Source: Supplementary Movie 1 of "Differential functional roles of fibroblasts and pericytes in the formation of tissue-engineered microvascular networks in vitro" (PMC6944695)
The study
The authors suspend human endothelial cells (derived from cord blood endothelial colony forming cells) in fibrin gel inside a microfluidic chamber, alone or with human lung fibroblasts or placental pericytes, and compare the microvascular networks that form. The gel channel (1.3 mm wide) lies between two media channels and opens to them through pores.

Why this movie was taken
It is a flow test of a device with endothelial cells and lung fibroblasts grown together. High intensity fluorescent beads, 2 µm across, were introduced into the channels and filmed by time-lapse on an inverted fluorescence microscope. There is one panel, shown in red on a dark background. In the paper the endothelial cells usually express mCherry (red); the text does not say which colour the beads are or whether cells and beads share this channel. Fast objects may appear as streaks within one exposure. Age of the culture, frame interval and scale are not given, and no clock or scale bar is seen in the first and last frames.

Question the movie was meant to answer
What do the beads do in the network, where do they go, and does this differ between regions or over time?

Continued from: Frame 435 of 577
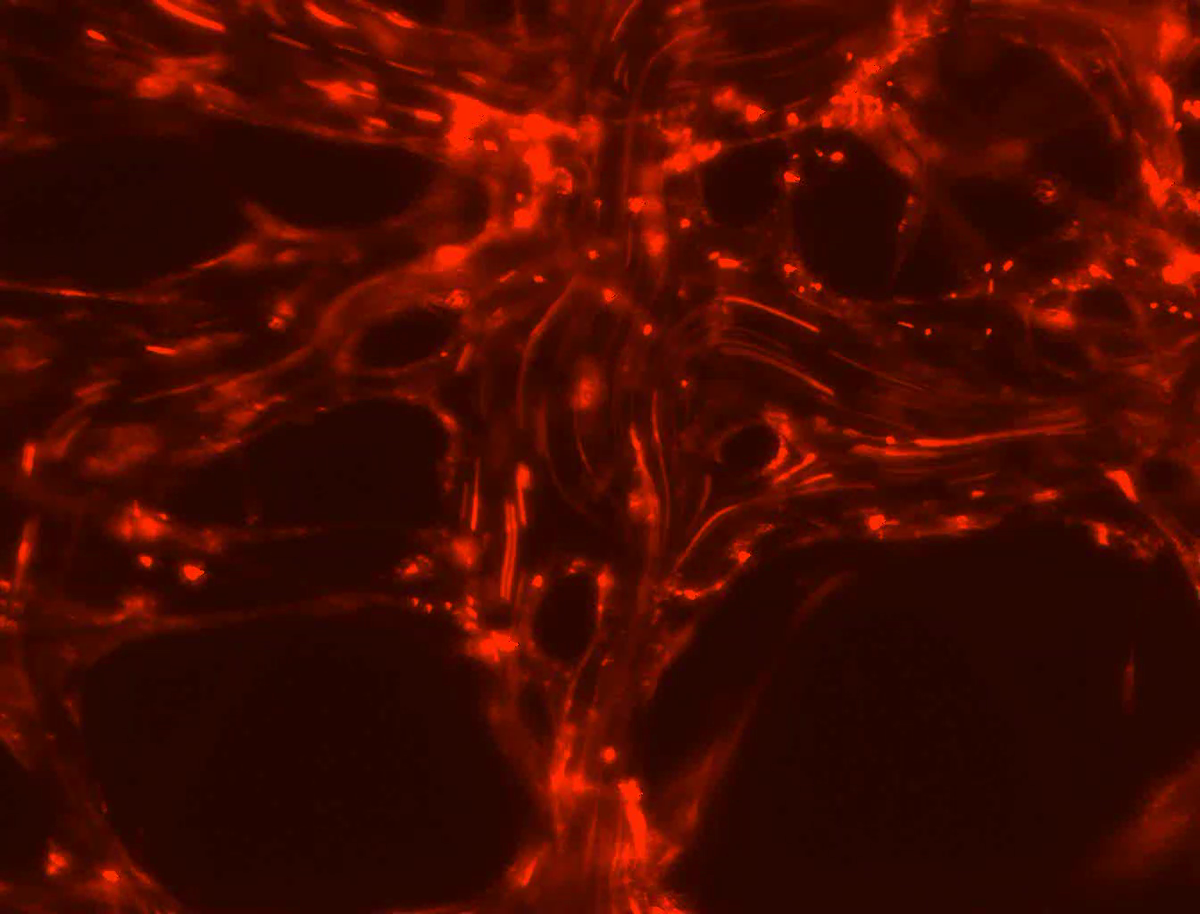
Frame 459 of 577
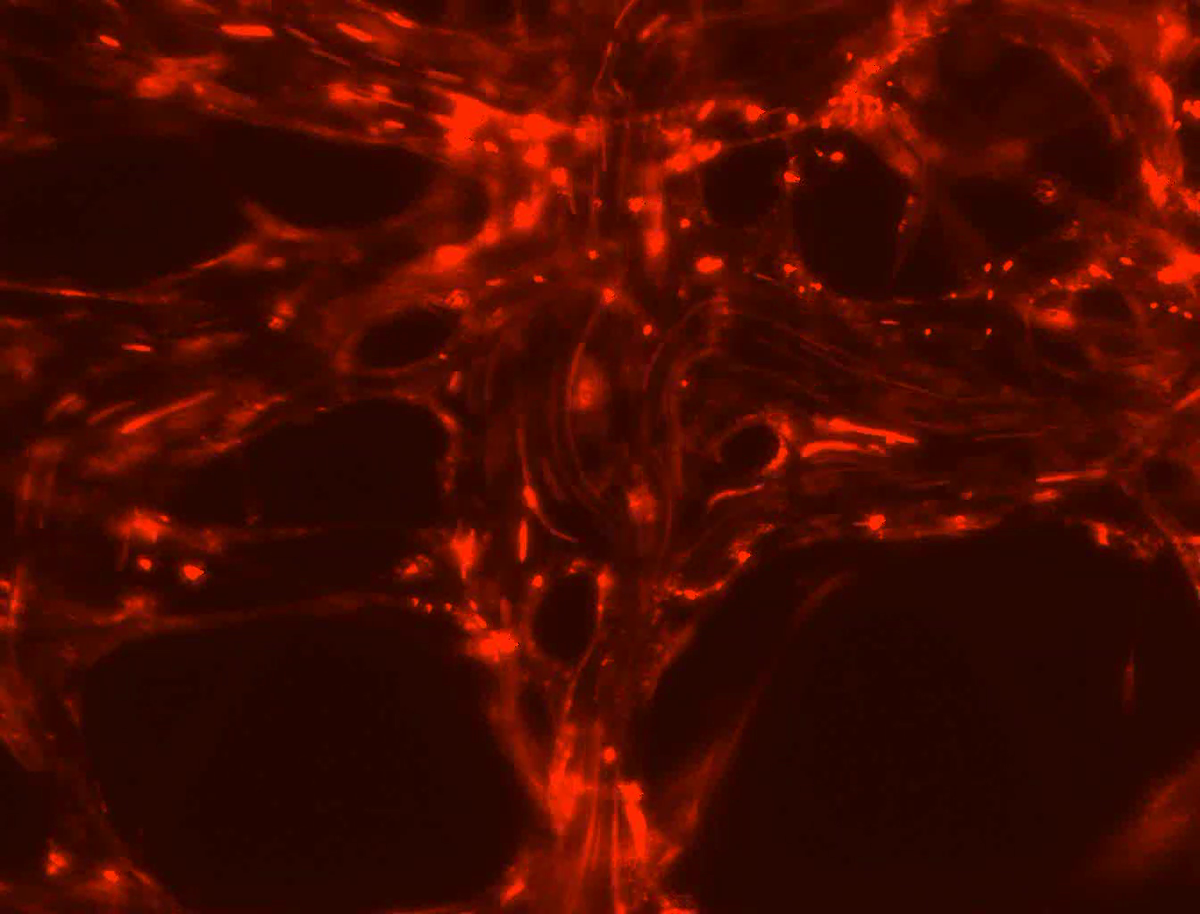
The left-hand branch, which passes over the small left island, keeps carrying medium outward from the junction toward the far-left vessel, feeding the second drainage path. In one new exposure, the inlet bead's long streak there is followed by brighter, shorter ones beyond its outer part. Beads in the upper-left vessel still head the opposite way, toward the junction, with streaks starting where the last ended. Neighbouring lumens can thus carry opposite flows, probably set by their pressure links rather than orientation.

At the small oval island, the stream divides again: a bead from the junction bends right over its top, while another nearby continues left with a shorter streak, supporting slower flow there.

Beads nearing the small round island again leave shorter streaks, and one passes beneath. The upper-path beads have probably turned toward the neck as faint S-shaped streaks. The trunk again carries long, fanning streaks, consistent with intermittent bead arrival. The large islands remain bead-free.

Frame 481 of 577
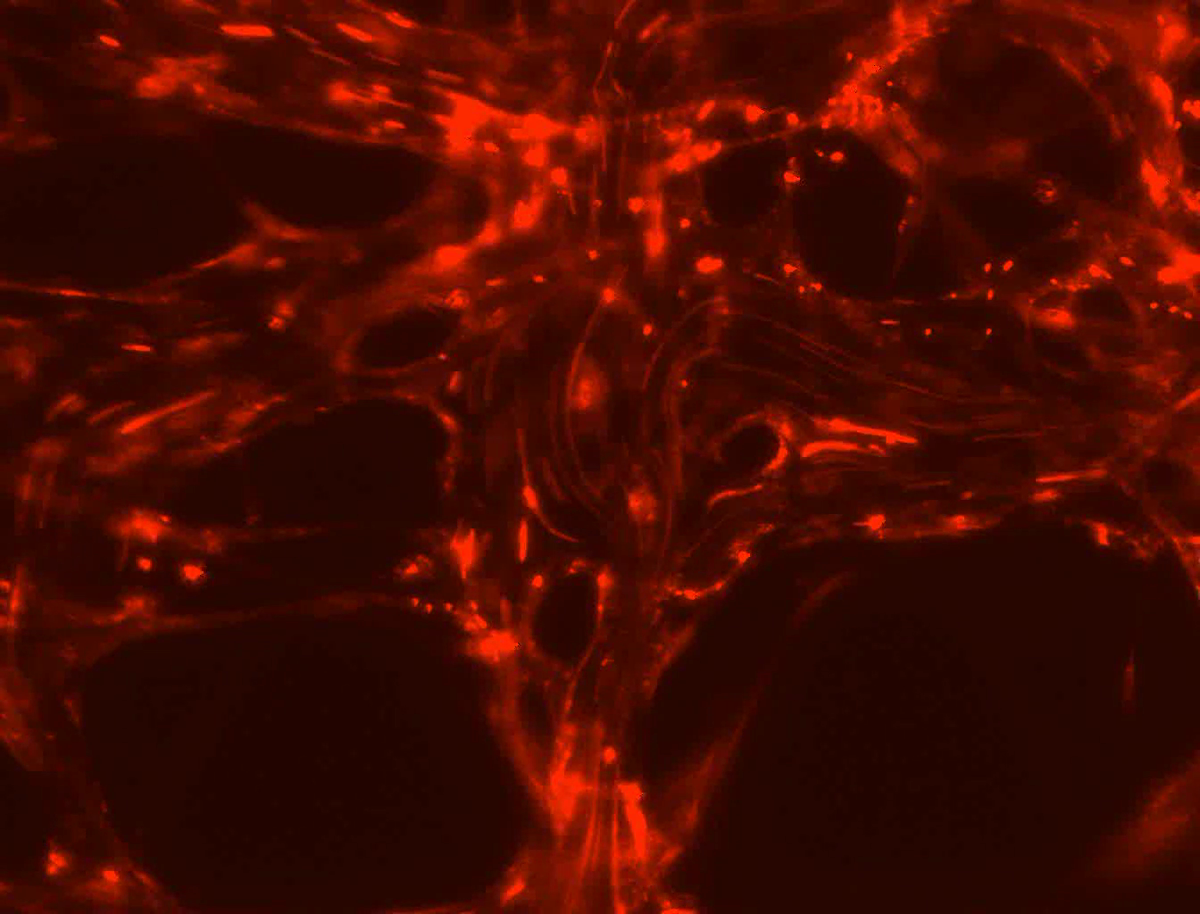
The network shows no new bead movement here, because the same exposure is still being held: even the fastest central streaks stay exactly where they were. This is therefore not evidence that flow paused, and it adds nothing about speed or driving pressure.

The faint streaks are easier to read now only because the held picture has sharpened. Long, nearly parallel lines cross the upper path of the right-hand branch, bend together, and continue as nested S-shapes toward the neck. Beside them, arcs from the upper junction bow the opposite way before converging on the same place. The two sets do not visibly cross, which supports the earlier reading of inflows running side by side in laminar flow. The faint lines are probably fast beads, whose light is spread along a long path, or beads slightly out of focus. The large islands remain free of moving beads.

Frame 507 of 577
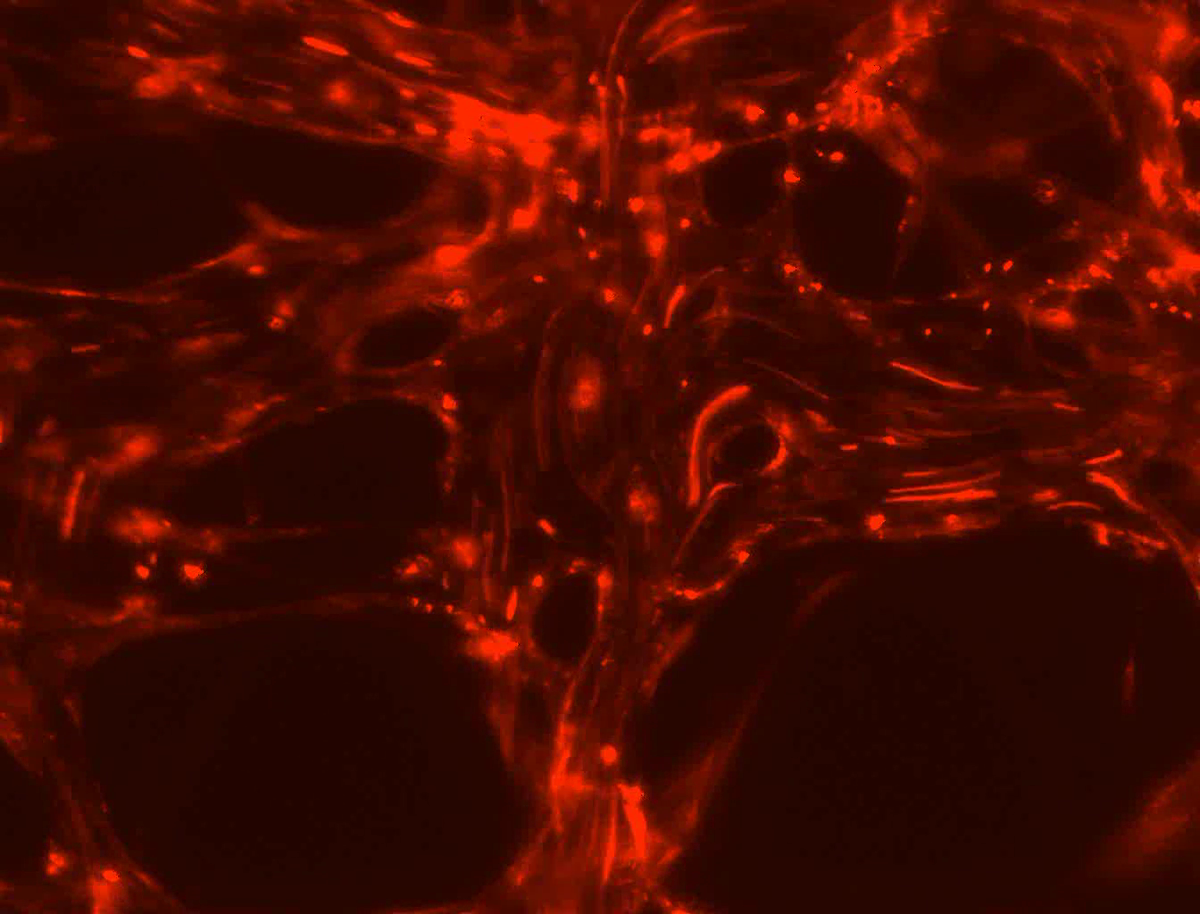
The small round island splits another incoming group, and the halves behave differently once past it. Two bright bodies arrived side by side on its upstream face. In the first of two new exposures, one takes the upper route while the other bends close beneath. In the second, the upper body sweeps around the island with a streak roughly 40% longer, and the lower one has probably entered the neck. The pattern of slowing upstream and speeding up beyond therefore repeats. Behind them, a tight group in the lower branch draws out into longer, parallel streaks, suggesting faster flow there.

The left-hand branch visibly feeds the far-left vessel: its long streak is followed by ones farther outward, then by streaks turning downward. This strengthens the earlier inference that it supplies the second drainage path.

Near the upper island, a second slow body rounds the corner of the island toward the neck. It has crept along the island's lower border at a modest pace, and its steps lengthen only now, so it was probably held back by slow fluid near the wall rather than stuck. Fixed spots remain, and the large islands show no moving beads.

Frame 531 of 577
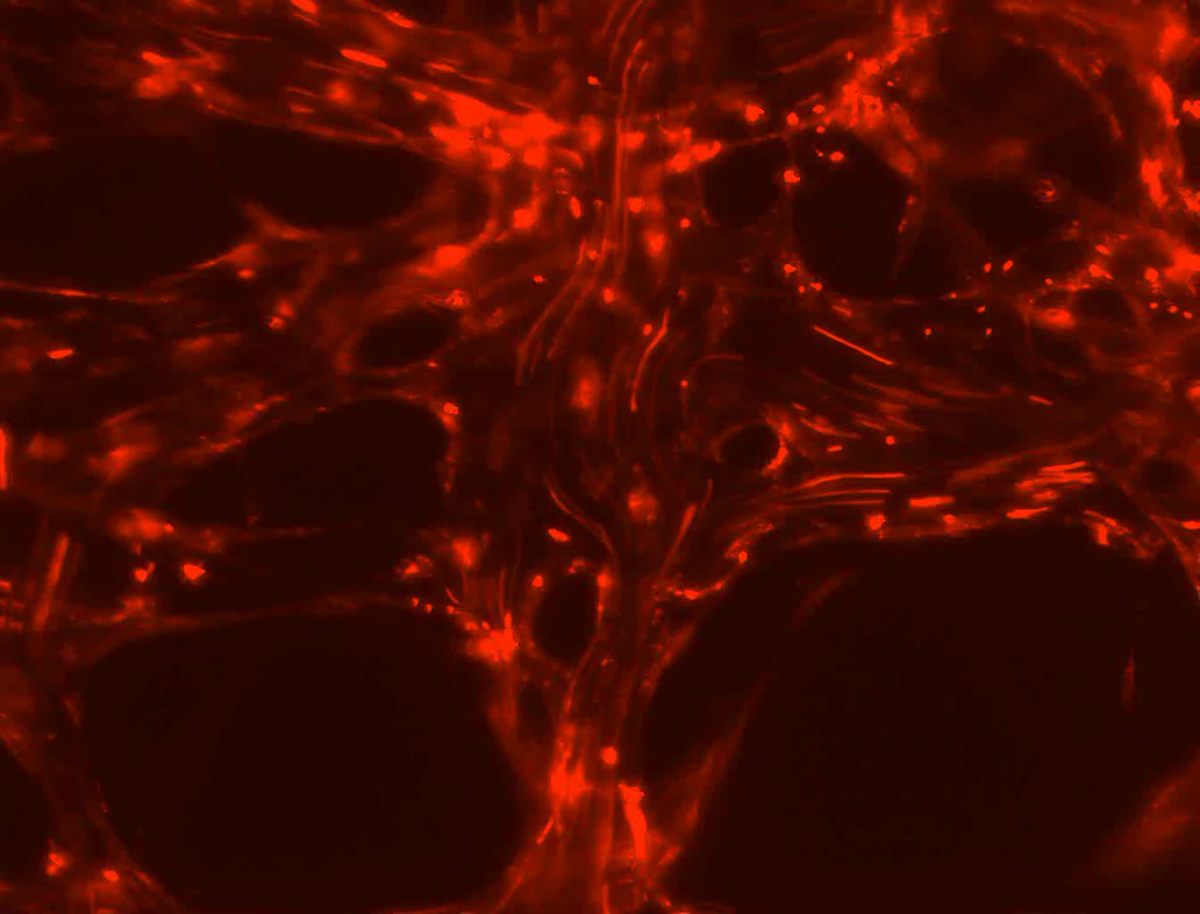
Material creeping along the upper island's border has again been drawn into the faster central stream, as the earlier clump was. In one new exposure the slow body's streak starts about where its last one ended but is about twice as long, and it points toward the neck. This supports speed depending on a particle's place in the network, because elsewhere flow looks steady: an upper-path bead from the right and a bead in the upper-left vessel each advance with little change in streak length.

In the lower branch, the tight parallel group also moves inward at similar lengths and starts bending beneath the small round island, with a fresh group behind.

At the small oval island, a bead from the junction takes the right-hand route into the neck. A short streak nearby barely moves, perhaps in the slow zone where flow divides.

In the far-left vessel, a downward streak starts where the last ended and is roughly half again as long, probably because inflows merge there. The large islands remain bead-free.

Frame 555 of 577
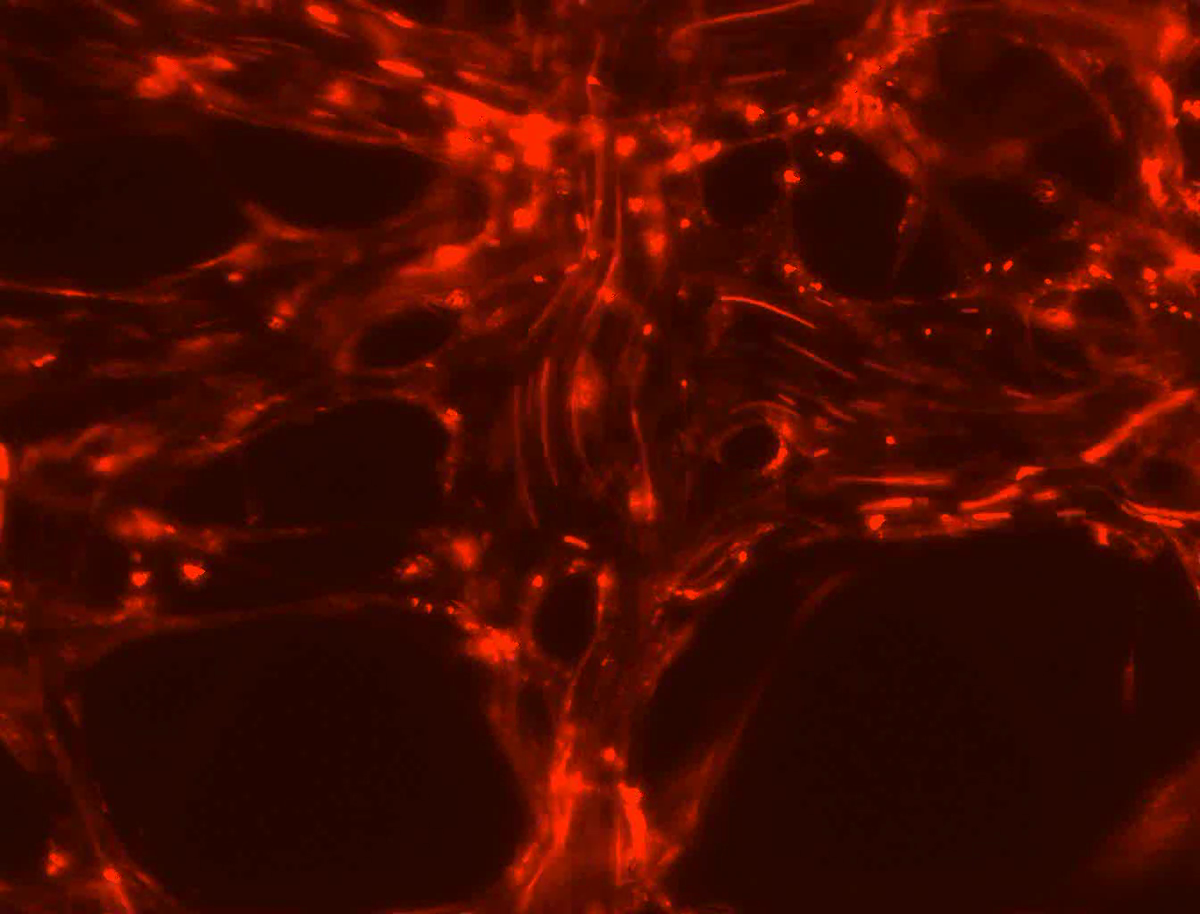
The lower part of the right-hand branch is fed by two lumens that meet beside a small gel island farther out. In one new exposure a thick, long streak appears along that island's upper side and shorter ones below it, both entering the branch where beads already flow inward. The front of each was just visible at the edge of view one exposure before, so both are moving inward. The thick one could be a clump or several beads together. Ahead of them the tight group has spread inward, and beads that led it have probably swept beneath the small round island toward the neck.

Driving pressure still looks steady: an upper-path bead and one in the upper-left vessel advance end to end at similar lengths. The body from the upper island now travels with the central stream, keeping its gained speed until its streak meets a fixed spot.

At the small oval island, the bead that barely moved has edged right over the top, so that dividing zone delays beads without necessarily trapping them. The large islands remain bead-free.

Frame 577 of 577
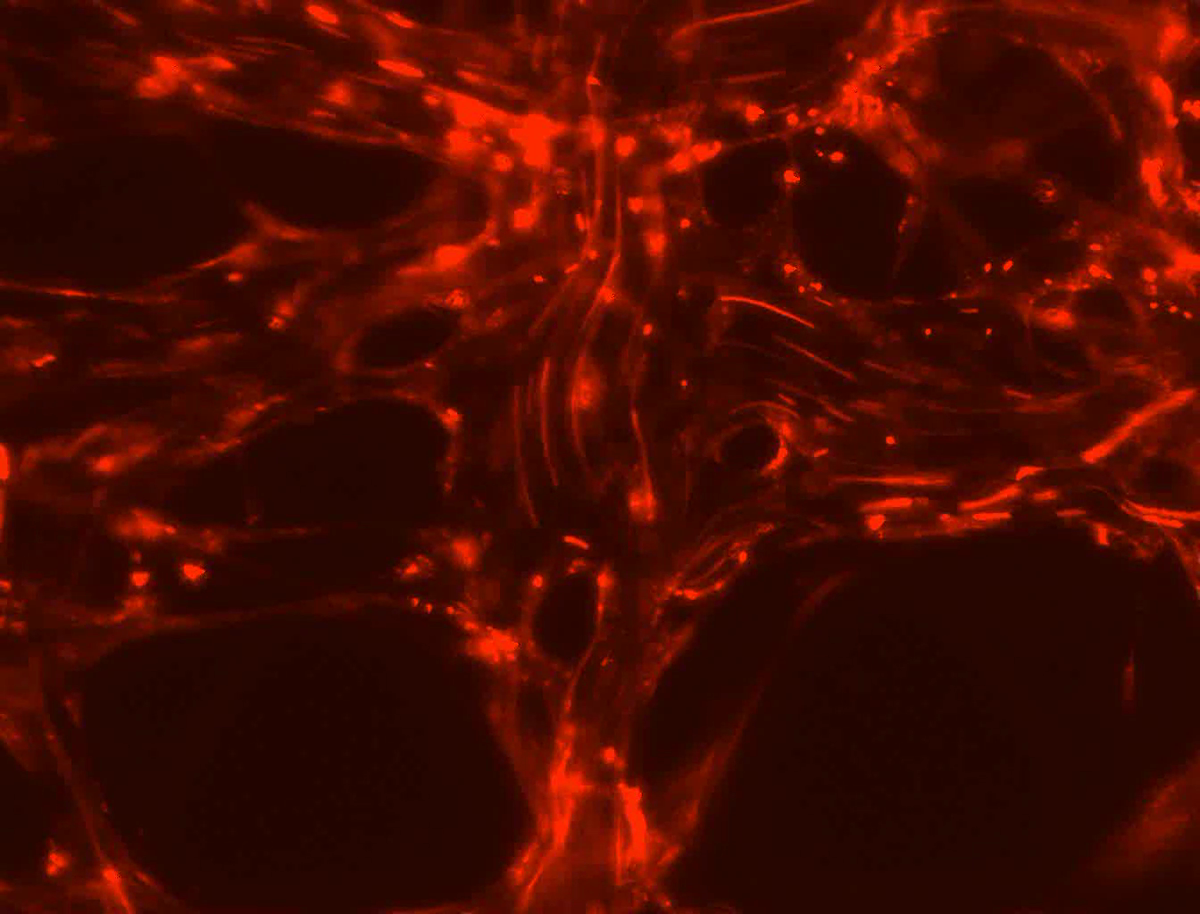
The network shows no new bead movement, because the same exposure is held to the end of the movie: even the fast streaks from the upper junction and the right-hand branch keep their positions and lengths. This does not mean flow stopped, and it adds no speed measurement.

Taken together, the movie shows connected, perfused lumens. Beads enter from the upper junction, the upper-left vessel and the right-hand branch. Most leave through the central trunk, while part of the junction's inflow turns into the left-hand branch and drains at the far left. Speed depends on place, slower near walls and where streams divide, faster where they merge, while similar advances over time, clearest in the upper-left vessel, suggest steady driving pressure.

My "no sign of leakage" holds only for 2 µm beads: fibrin may help hold them back, and smaller molecules could still cross the endothelium. Whether the fixed spots are adhered beads, beads taken up by cells, or labelled cells remains unresolved.

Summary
Endothelial cells, with fibroblast support, have formed connected lumens that carry medium and 2 µm beads around islands of gel. Times are frame numbers, because no frame interval is given and each exposure is held for about 24 frames. Perfusion is visible at frame 1, and by frame 47 successive streaks joining end to end indicate flow from the upper junction and right-hand branch into the central trunk. The upper-left vessel also feeds the junction. A second drainage path at the far left is visible by frame 47. It is supplied by the left-hand branch, into which a bead from the inlet above the junction can be followed (389–435).

Streams converge in the neck without visibly crossing (147), as expected of laminar flow. Gel pillars divide them: the small round island at 241 and 507, the small oval island at 291 and 459. Beads slow near walls and where streams divide, then speed up where they merge. Bead arrival in the trunk is uneven, but advance per exposure in the upper-left vessel stays similar from start to end, suggesting steady driving pressure. Vessel outlines do not visibly remodel.

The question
The movie answers this partly. Most moving beads stay within the lumens and pass through the trunk, while others drain at the far left (47–147, 435–531). Regional differences are clear within the field: a slow body near the lower wall advances about a quarter as far as a bead in mid-stream (337), and beads slow at the round island's upstream face (435). Over time, bead arrival varies but the flow pattern persists from frame 1 to the last new exposure, at 554; the held pictures at 481 and 577 add nothing. Absolute speed, flow rate and entry through the pores cannot be judged without a scale, frame interval or wider view. Bead-free large islands suggest retention, but do not establish barrier function.

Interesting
First, slow material beside the upper island twice enters the central stream and speeds up (389–435, 507–555). Both bodies can be followed from frame 1 and were already creeping then, at about a tenth or less and about a fifth of the stream's advance per exposure. That favours slow travel near a wall or in a weak side path over firm attachment and release, though rolling contact with endothelium remains possible. I am confident of the creeping and the speeding up, but unsure about contact. Confocal imaging with separately coloured cells and beads, at several flow rates, would test it.

Second, small gel pillars repeatedly split flow, with slow zones upstream. In a zebrafish venous plexus, tissue pillars form, elongate and fuse where simulated shear stress drops (PMC6026200), so these pillars might enlarge or merge. The splitting is clear; remodelling is a guess. Days of imaging with flow on or off, alongside shear maps, would test it.

Third, many bright spots stay fixed on island borders and at junctions throughout. They could be adhered beads, beads taken up by cells, or labelled cells. Their persistence is certain, their identity is not. Imaging before bead loading, then staining membranes and lysosomes, would distinguish these.

